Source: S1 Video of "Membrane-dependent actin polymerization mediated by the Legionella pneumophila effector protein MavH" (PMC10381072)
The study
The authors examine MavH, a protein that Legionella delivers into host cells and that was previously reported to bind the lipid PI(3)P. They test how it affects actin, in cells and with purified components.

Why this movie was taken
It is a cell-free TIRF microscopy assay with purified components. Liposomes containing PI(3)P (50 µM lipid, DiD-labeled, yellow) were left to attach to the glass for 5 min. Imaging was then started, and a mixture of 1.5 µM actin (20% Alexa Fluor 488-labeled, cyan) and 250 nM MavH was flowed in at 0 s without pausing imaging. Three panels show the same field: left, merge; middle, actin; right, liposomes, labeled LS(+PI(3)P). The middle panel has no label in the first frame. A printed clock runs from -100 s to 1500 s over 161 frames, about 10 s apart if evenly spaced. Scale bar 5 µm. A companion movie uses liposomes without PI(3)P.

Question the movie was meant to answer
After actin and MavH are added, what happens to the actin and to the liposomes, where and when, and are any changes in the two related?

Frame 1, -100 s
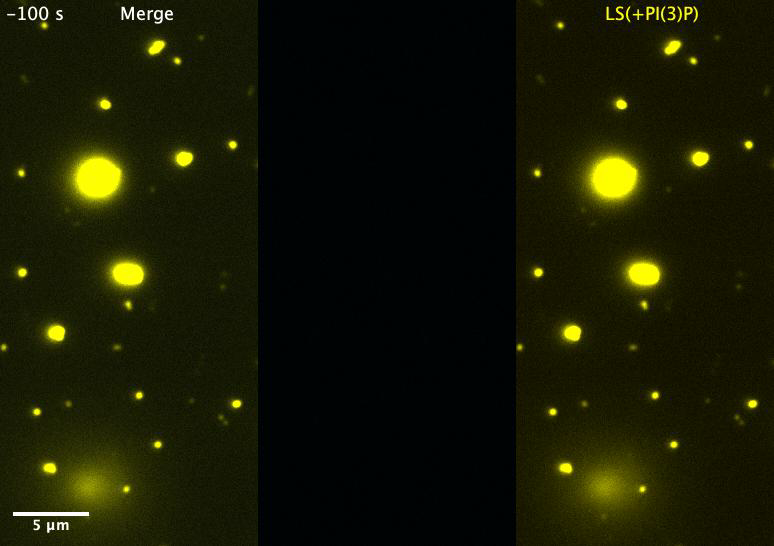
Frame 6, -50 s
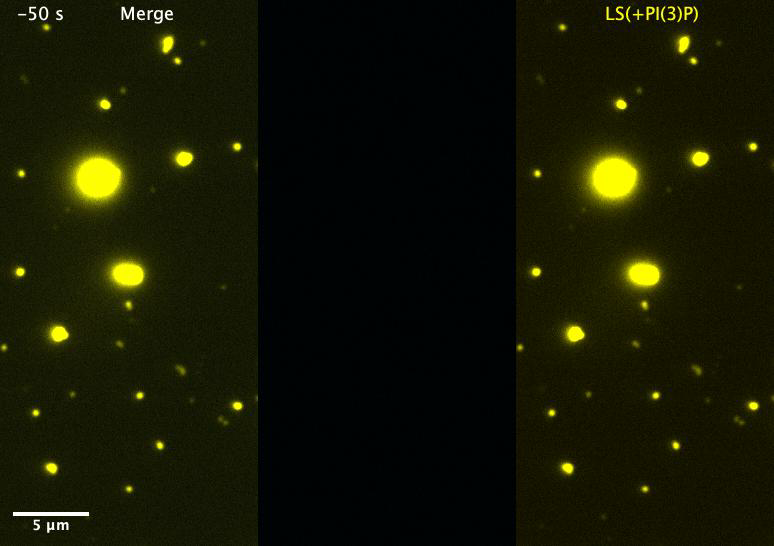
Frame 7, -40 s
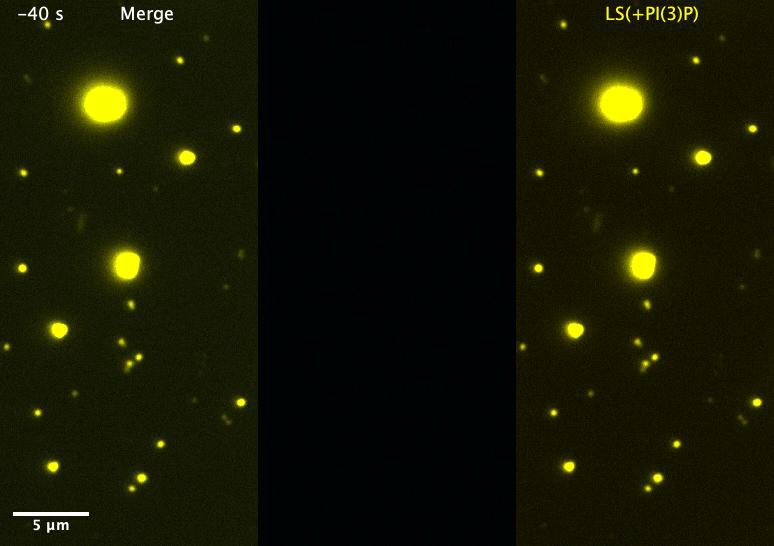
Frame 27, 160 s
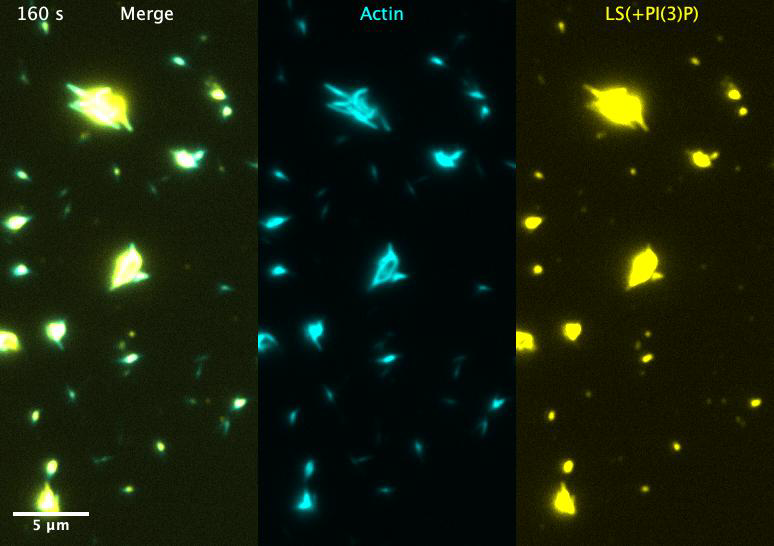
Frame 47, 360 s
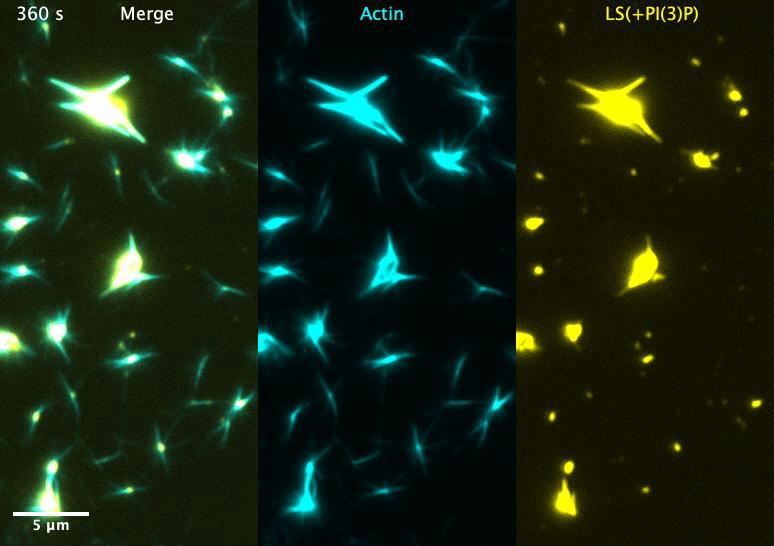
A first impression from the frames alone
Bundles seem to run across or along the liposome and overshoot it, so spikes may be paired ends of one spanning bundle rather than separate radial protrusions. Seen: by 30 s actin on the large liposome is already an angular patch while its DiD outline is still round. By about 80-260 s it resolves into a few straight bundles crossing under the body, and the spikes lie near the ends of these lines, with the upper-left and lower-right arms roughly collinear. On the oval, actin forms a hollow triangular frame along the membrane edges, with spikes at its corners. Established: actin was added outside, so outward spikes are not the usual case of filaments pushing from inside a vesicle. Inference: tangential bundles that bind membrane along their sides and become longer than the vesicle could stretch it between their two ends like a tent on poles. This explains membrane lagging behind actin and needs no nucleator at each tip. The notes mention membrane spreading along bundles but not the paired-end geometry.

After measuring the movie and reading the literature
Small liposomes grow two opposite actin spikes
In one movie, all eight small liposomes measured grew two opposite actin spikes that both lengthened, as if one bundle ran across each, but most spikes on the two large liposomes first pointed out could not be shown to be paired this way.

The tests that would settle this cannot be run here: filament polarity, height, side of the bilayer, and a second field with PI(3)P. The first reader's main example also came out against it.

Purified actin and MavH were added outside PI(3)P liposomes, which grew spikes. Are spikes paired ends of bundles running across? On the two large liposomes named, only 2 of 8 spikes are shown to be. On the star, actin starts as an angular patch in a round outline and resolves into bundles before the display clips. One lower-edge bundle lengthens from 2.12 to 3.54 um and passes both lipid edges. But the upper-left and lower-right arms differ by 15-18 degrees in axis, with a gap at the onset of the second, although from the liposome centre they look roughly opposed. The oval's three spikes are unpaired.

One star spike comes from a loop: for nine frames actin is curled within the footprint and the lipid edge is still, then the loop opens and actin and lipid advance together. This is a single event. It suggests a bent bundle straightening; the force is not measured.

The better support is on small liposomes nobody named. At frame 37, 8 of 8 carry two opposite spikes, 7 of 7 when only isolated ones are counted, and both sides lengthen on 8 of 8. The result holds over most settings, but the farthest probe at frame 33 drops it to 4 of 6. Larger liposomes pair less often, 1 of 6 at frame 37 but 3 of 7 later, and the size contrast depends on the cut, so I do not claim a size rule. The movie without PI(3)P shows no spiked liposomes, but gives only a handful of small cases.

I favour a bundle spanning each small liposome in this field, at about 65%. Two separate bundles at opposite poles remain possible because the centre is not resolved. For large liposomes independent spikes are more likely. Membrane lag is mostly 0.05-0.15 um after background subtraction, so it adds little.

The paper reports protrusions along filaments, elongated liposomes and longitudinal fibres, and Fig 5A shows the star; I found no pairing analysis in text, Figs 4-6, S6 or the rebuttal passages. Bundles protruding from both ends are known inside vesicles (PMC7680900). What is left is the outside-in setting, and the nearest outside-in paper could not be opened.

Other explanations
1. Independent radial protrusions. For: the lower-right star spike starts late and dim with a gap in TIRF; oval 0 of 3 paired; larger liposomes 1/6 to 3/7 opposed. Against: 8/8 small liposomes opposed; one lower bundle crosses. About 10% for small liposomes, about 60% for most spikes on large ones.
2. Two separate bundles at opposite poles of a small liposome, placed by tension or crowding. For: gives 180 deg without a spanning bundle; gains at the two ends often differ; continuity unresolved. Against: bright centre and both sides present early, though blur weakens both. About 20%.
3. Capture of a bundle formed in solution. For: filaments form in solution in S2. Against: actin appears on the star and oval already in place within 10-30 s. About 5%.
4. Actin inside. For: at the loop DiD lies at or beyond actin. Against: actin added outside; EM shows fibres decorating tubules; at other tips actin is level or slightly ahead. About 5%. This rival concerns side, so it could coexist with a spanning bundle.
5. Artefact of neighbours, drift, saturation or detector. Against: 7/7 among isolated ones; drift small; key star shapes read before clipping. For: far-probe loss at frame 33; TIRF hides links at height. About 5%.

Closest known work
Nearest: PMC7680900 (passages read). Fascin-actin bundles inside vesicles: in small vesicles bundles protrude from both ends, some longer than the diameter; floppier bundles bend around the periphery. Same: paired ends and bent bundles. Differs: actin inside, fascin, vesicles of 7-16 um. Left as new: paired spikes with actin supplied from outside by a PI(3)P-bound effector.
PMC13039813 (passages read): actin rings and discs in VASP droplets, deformation once filaments exceed the diameter, snapping of droplet shape in simulations. Differs: droplet, actin inside.
PMC4934920 (passages read): theory of filament bundling into membrane tubes, including bent tangential filaments; cites Liu 2008 for branched actin growing from outside giving filopodia-like protrusions. Liu 2008 (PMC2739388) was unavailable, so this nearest outside-in experiment is unchecked.
PMC8832490 (passages read): outside filaments pull nanotubes by myosin.
PMC6697732 (passages read): WHAMM actin scaffold and autolysosome tubulation; no spanning bundle.

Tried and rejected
Pooling all spikes: 0.57 opposed within 20 deg vs 0.15 by chance at frame 33, weakening to 0.39 and 0.38 at frames 37 and 42 (p 0.02-0.03). Size rule as a headline: rejected, since the split was post hoc and Fisher runs from 0.003 to 1.0 over cuts and frames. 'Similar rates at both ends': narrowed to 'both lengthen', since gains differ up to about twofold among uncontaminated cases. Some box-fit axes at frames 23-26 contaminated; frames 28-30 used. Kymograph length jumps at frames 27-28 partly reflect another spike entering the line, so lower-edge lengths stop at frame 24. Fixed DiD thresholds exaggerate lag.

